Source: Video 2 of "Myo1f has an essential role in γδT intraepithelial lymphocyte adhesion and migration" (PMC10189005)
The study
The authors isolate γδ T intraepithelial lymphocytes from the small intestine of wild-type and Myo1f knockout mice and test what Myo1f, a motor protein linking actin to the plasma membrane, does in them.

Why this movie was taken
It is the knockout half of a random-migration comparison; Movie 1 is the wild-type counterpart. Purified, cultured Myo1f-/- cells (200,000) were seeded for 30 min at 37 °C in a collagen IV-coated µ-Slide Chemotaxis chamber, non-adhered cells were removed and complete medium was added, with no recombinant chemokine. Single greyscale view, no fluorescent marker described. Stated timing: one image every 30 s for 30 min, played at 10 frames per second; the file has 73 frames, many repeated, so time per frame is uncertain. No scale bar or clock.

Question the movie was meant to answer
How do Myo1f-/- cells behave on collagen IV when no chemokine gradient is present?

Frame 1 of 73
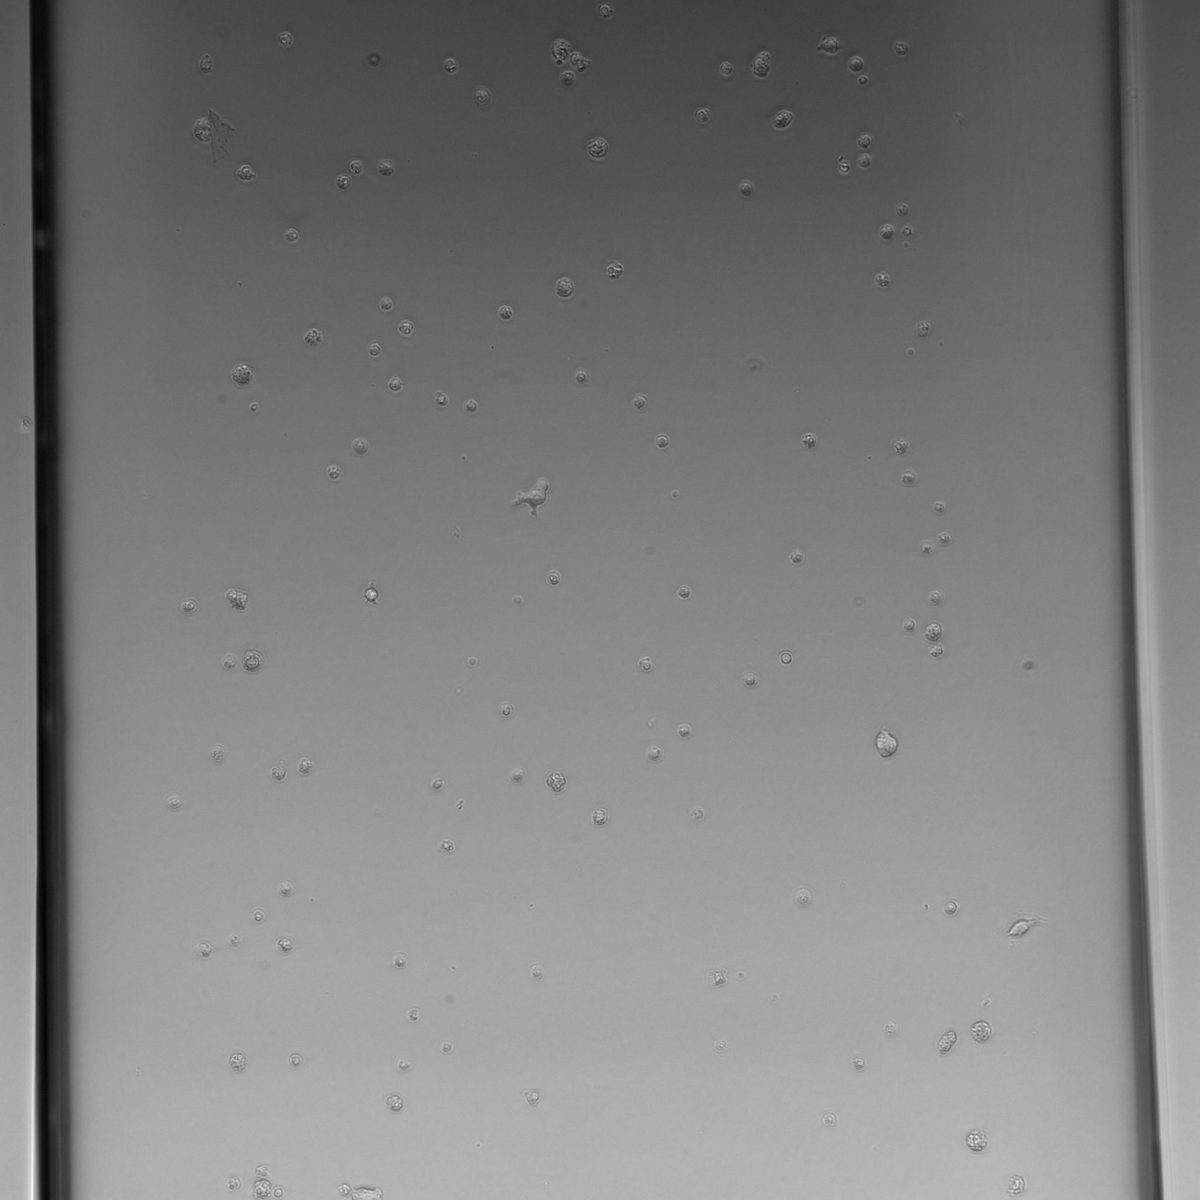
These are probably cultured Myo1f-/- γδ T intraepithelial lymphocytes, settled on collagen IV, a main protein of the basement membrane they patrol beneath and between gut epithelial cells. A crawling T cell normally pushes out an actin-rich front, grips the matrix through integrins (α1β1 is a known collagen IV receptor) and pulls its rear along with myosin II. Myo1f, a single-headed myosin, ties cortical actin to the plasma membrane, so its loss could alter membrane tension, protrusion or integrin-based adhesion. With no added chemokine, the movie tests the cells' own drive to move: whether they polarise, and whether they travel or stay put.

At the start, the population is sparse and mostly unpolarised. Nearly all cells are small and round, without an obvious leading edge or trailing uropod, and most sit apart, so neighbours should rarely obstruct them. They remained after the wash, which suggests some attachment, but roundness alone cannot separate weak adhesion from a resting state. Several larger, granular cells may be activated blasts or dying cells. A few spread or tapered cells, one with a thin tail, show that some cells can extend on this surface, though they could be another cell type. Motility cannot be judged from one frame, nor can a knockout effect without the wild-type movie.

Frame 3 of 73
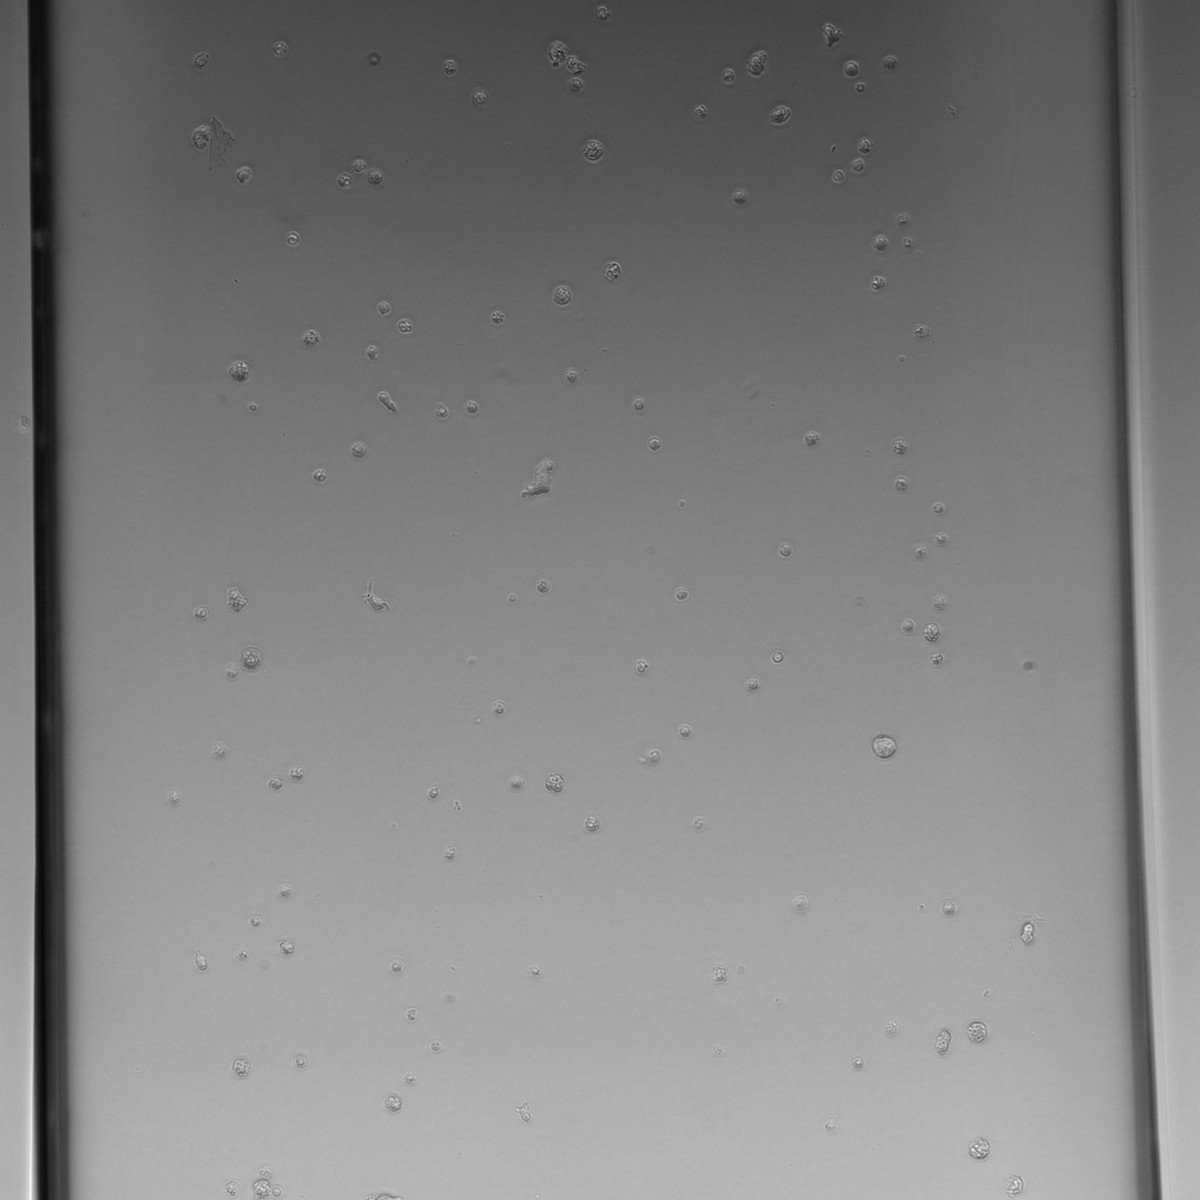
A few cells break or renew symmetry without any added chemokine, while most stay round. One compact cell, which already carries a thin process, lengthens it and then flattens into an irregular body with several arms. A round cell stretches into a rod, and a third elongates and then shortens again to an oval. Local actin polymerisation pushing against the membrane, held by new integrin contacts, probably drives this, so loss of Myo1f does not abolish protrusion if these are knockout lymphocytes.

Extension is also reversible: the tapered cell shortens to an oval, but its thin strands stay on the surface beside it. They are probably retraction fibres at contacts that still hold while myosin II contraction pulls the body away. The central spread cell remodels its outline and advances about half a body width.

Many round cells shift by up to about a cell diameter without forming a visible front. Directions vary, but enough lean the same way that weakly held cells may be drifting in residual flow; nearby stationary specks and fixed chamber walls argue against stage movement.

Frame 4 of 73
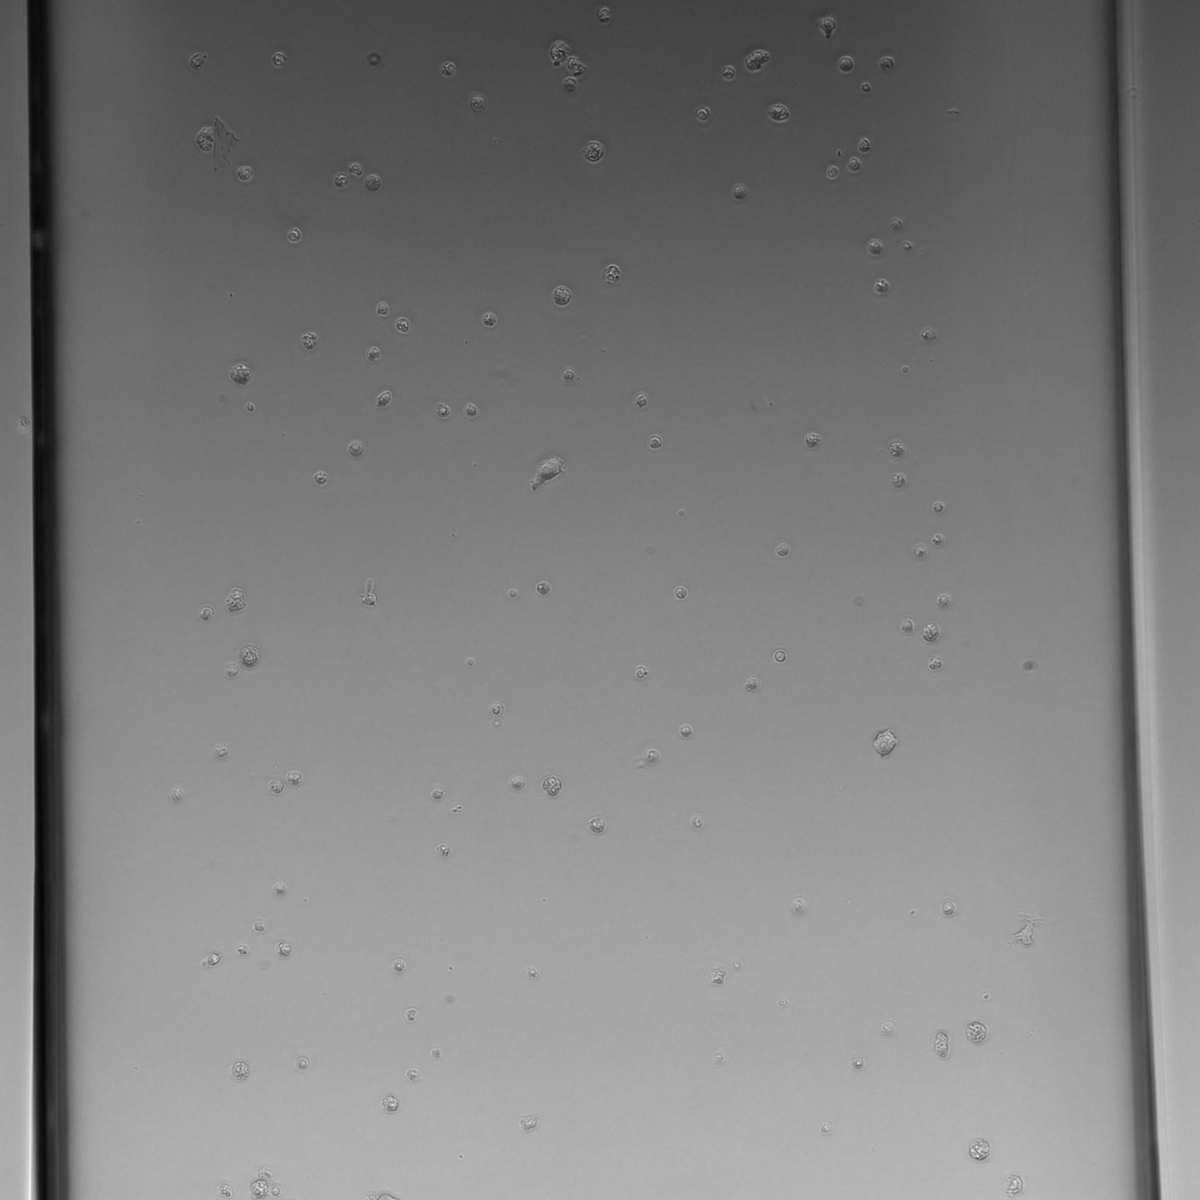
The few polarised cells keep cycling between spreading and retraction, and only one makes clear headway. The central cell has resolved into a teardrop, with a broad front and a narrow trailing end, and has advanced part of its length along the same heading. This suggests stable front-rear polarity, with actin-driven protrusion ahead and contraction behind.

Elsewhere, shape change buys little travel. The multi-armed cell withdraws most of its arms into a compact body but keeps one thin process, while the rod-shaped cell rounds up. Near the opposite wall, an oval cell flattens into a pointed, thin shape, probably by gaining matrix contacts. One tapered cell shifts about its own diameter and leaves a small knob behind, perhaps a retracting uropod.

Most cells remain round and take small steps in mixed directions, even between neighbours, with only a slight shared lean in this interval. Weak crawling, passive jostling of loosely held cells and a slow common drift could all contribute.

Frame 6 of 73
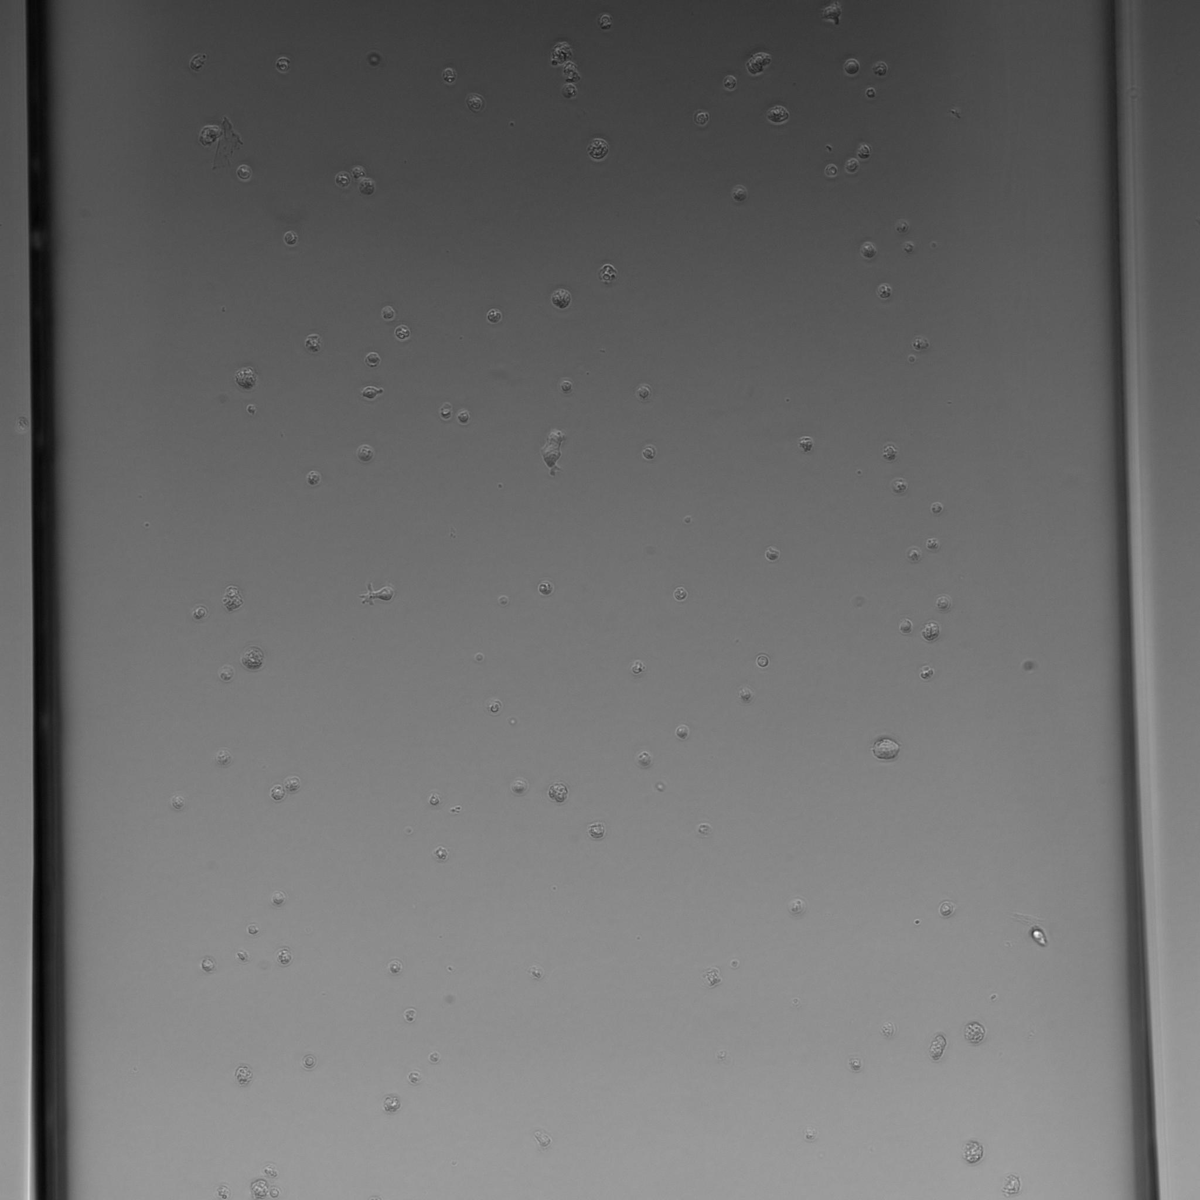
The few active cells are reorganising their polarity without making much ground. The central cell swings its tail round to a new side and stays elongated, but advances only about half a body length, as expected of a cell crawling without a cue. The multi-armed cell spreads again, then pulls its body into a bulb on one side, with branched processes opposite; these may be the front or adhesions it cannot yet release. A third cell flattens into a crescent, then a teardrop, moving roughly its own diameter.

The thin, spread cell near the chamber wall collapses within one frame into a compact, refractile oval and stays so. Contraction with loss of grip is likely, though mitotic rounding or early death could look similar.

Most cells remain round. About two thirds now step the same way along the channel, so weakly held cells carried by residual flow remain plausible.

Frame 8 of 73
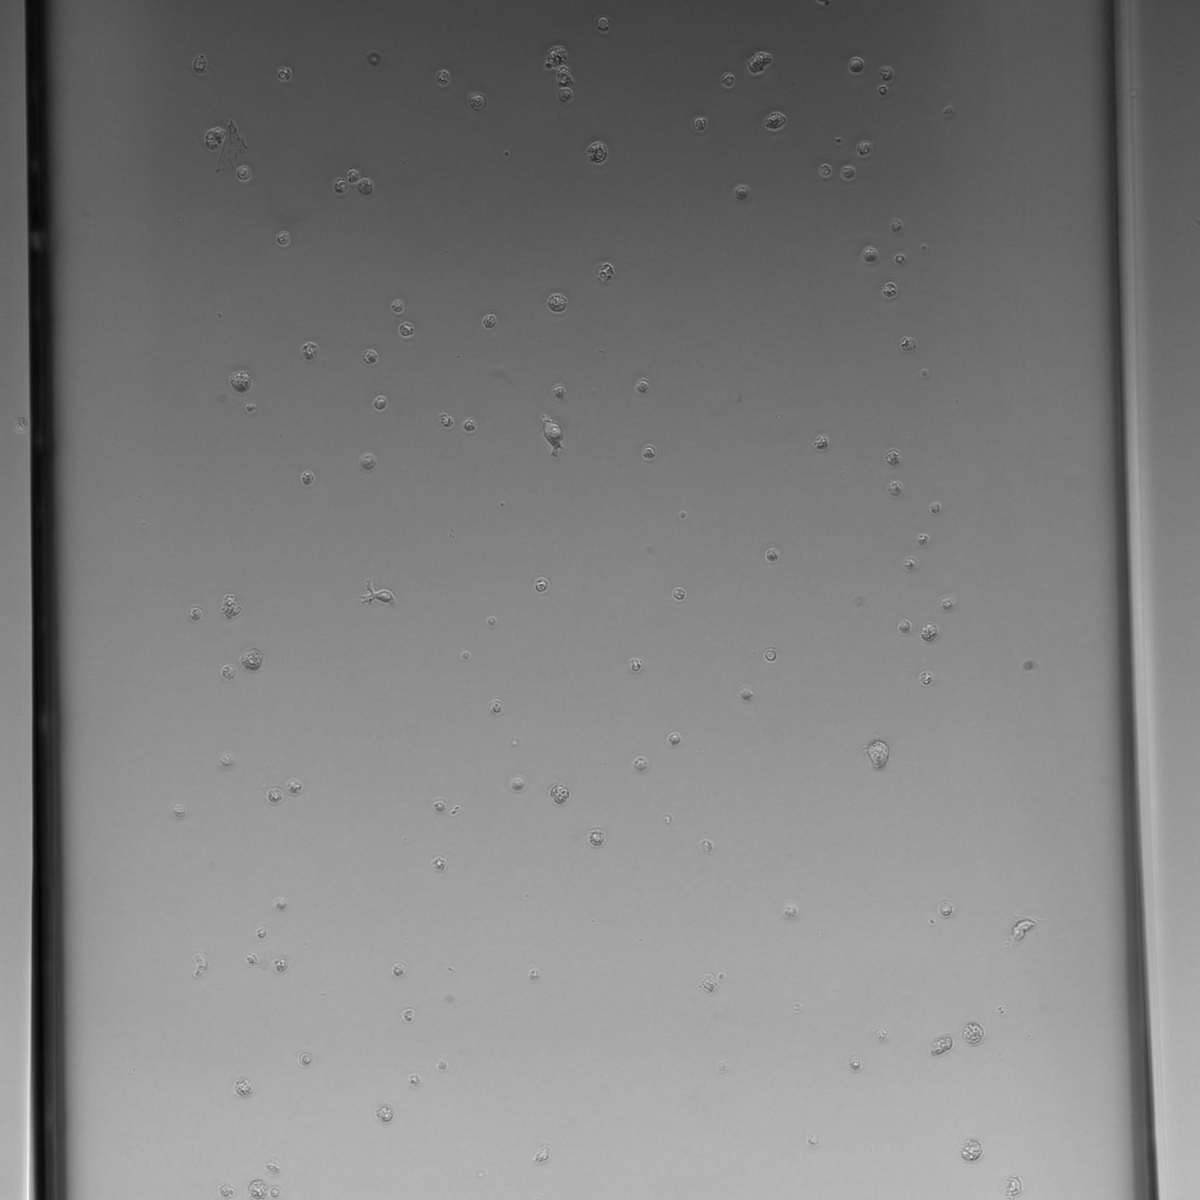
The collapse of the cell near the chamber wall proves reversible: it stays compact and refractile at first, then flattens into an irregular, curved body close to the same place. Mitotic rounding or early death now looks less likely. Contraction and loss of grip followed by new actin protrusion and adhesion fits better, so these cells, if Myo1f-/-, can re-spread on collagen IV.

The central cell is reorganising its polarity again. It broadens into an L-shape, then narrows with processes at both ends, as if competing fronts form before one dominates, and advances less than a body length. The multi-armed cell keeps its arms extended but its body barely moves, probably because protrusion is not coupled to rear release. Activity also appears in new cells: a large oval cell tapers at one end, and a previously round cell becomes irregular, while a tapered neighbour rounds up.

Most cells remain round and step in mixed directions, often less than a diameter, so uniform flow cannot explain all their movement.

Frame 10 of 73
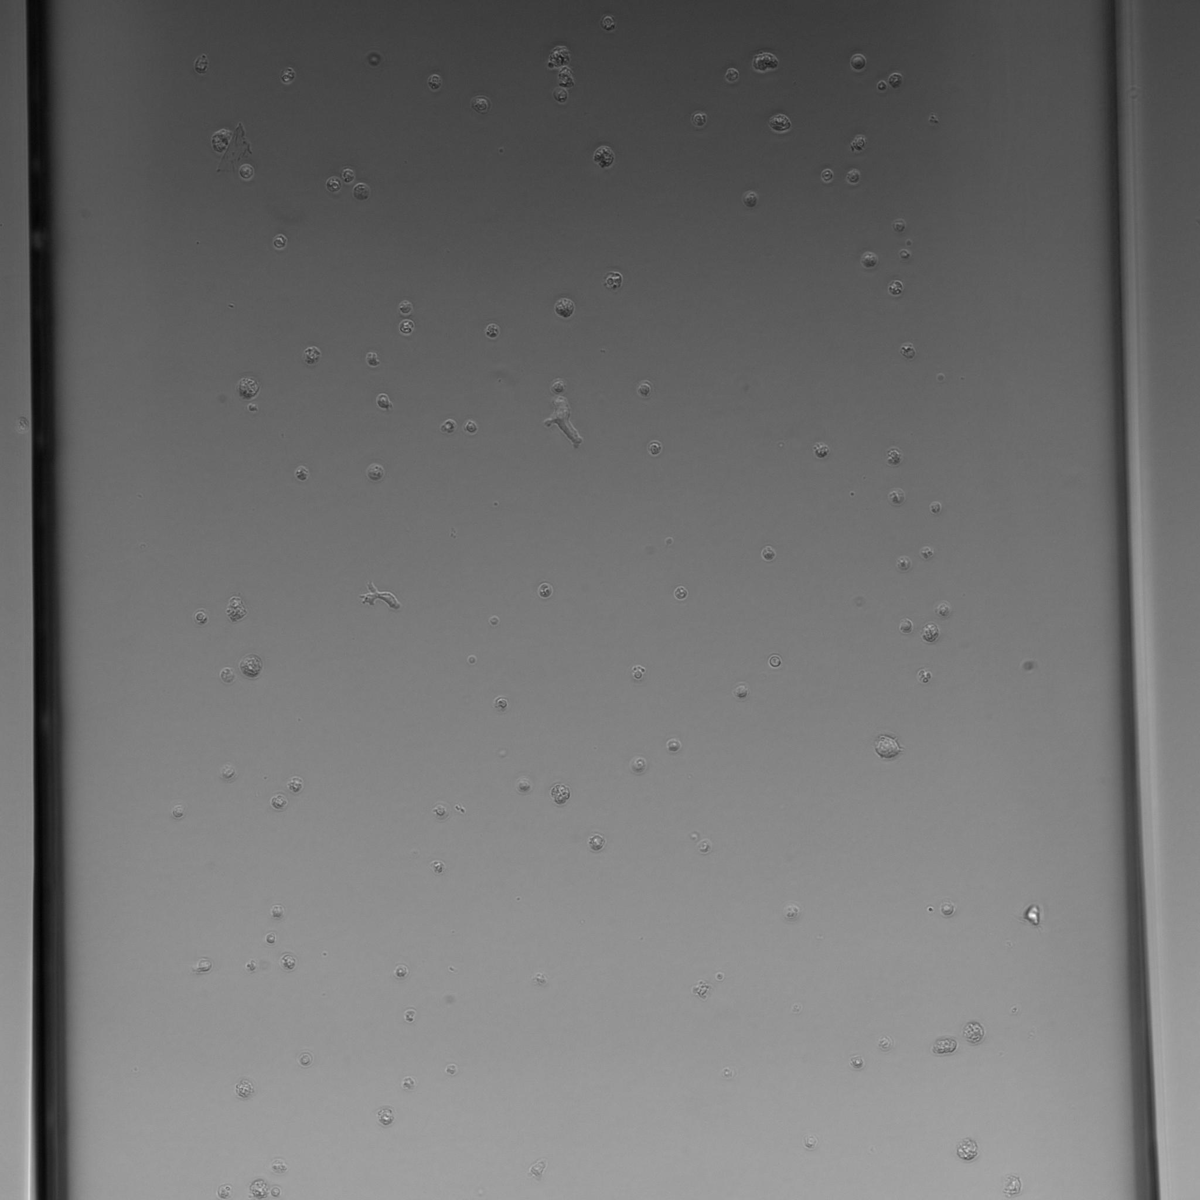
The few adherent cells keep switching between extension and contraction, and the central cell begins to reverse its heading. It first regathers into a tapered body and advances about a third of its length, until it nearly touches a round neighbour. It then sends a long arm the opposite way while keeping a short side process. Actin has probably found a new dominant front, but the cell body has yet to follow; whether the near contact caused the switch is unknown. The multi-armed cell stretches and bends its body away from its branched processes, which stay put. That fits my earlier suspicion that they are adhesions it cannot release, not a front.

The cell near the chamber wall contracts again, becoming oval, then small, angular and highly refractile, about a body width away. Repeated spreading and collapse suggests its grip on collagen IV is unstable, though stress or early death returns as a possibility. The large tapered cell also rounds up, as does an elongated cell near the opposite wall.

Most round cells still shift a fraction of a diameter without a visible front, in mixed directions but with a shared lean along the channel, so true crawling remains confined to a minority.

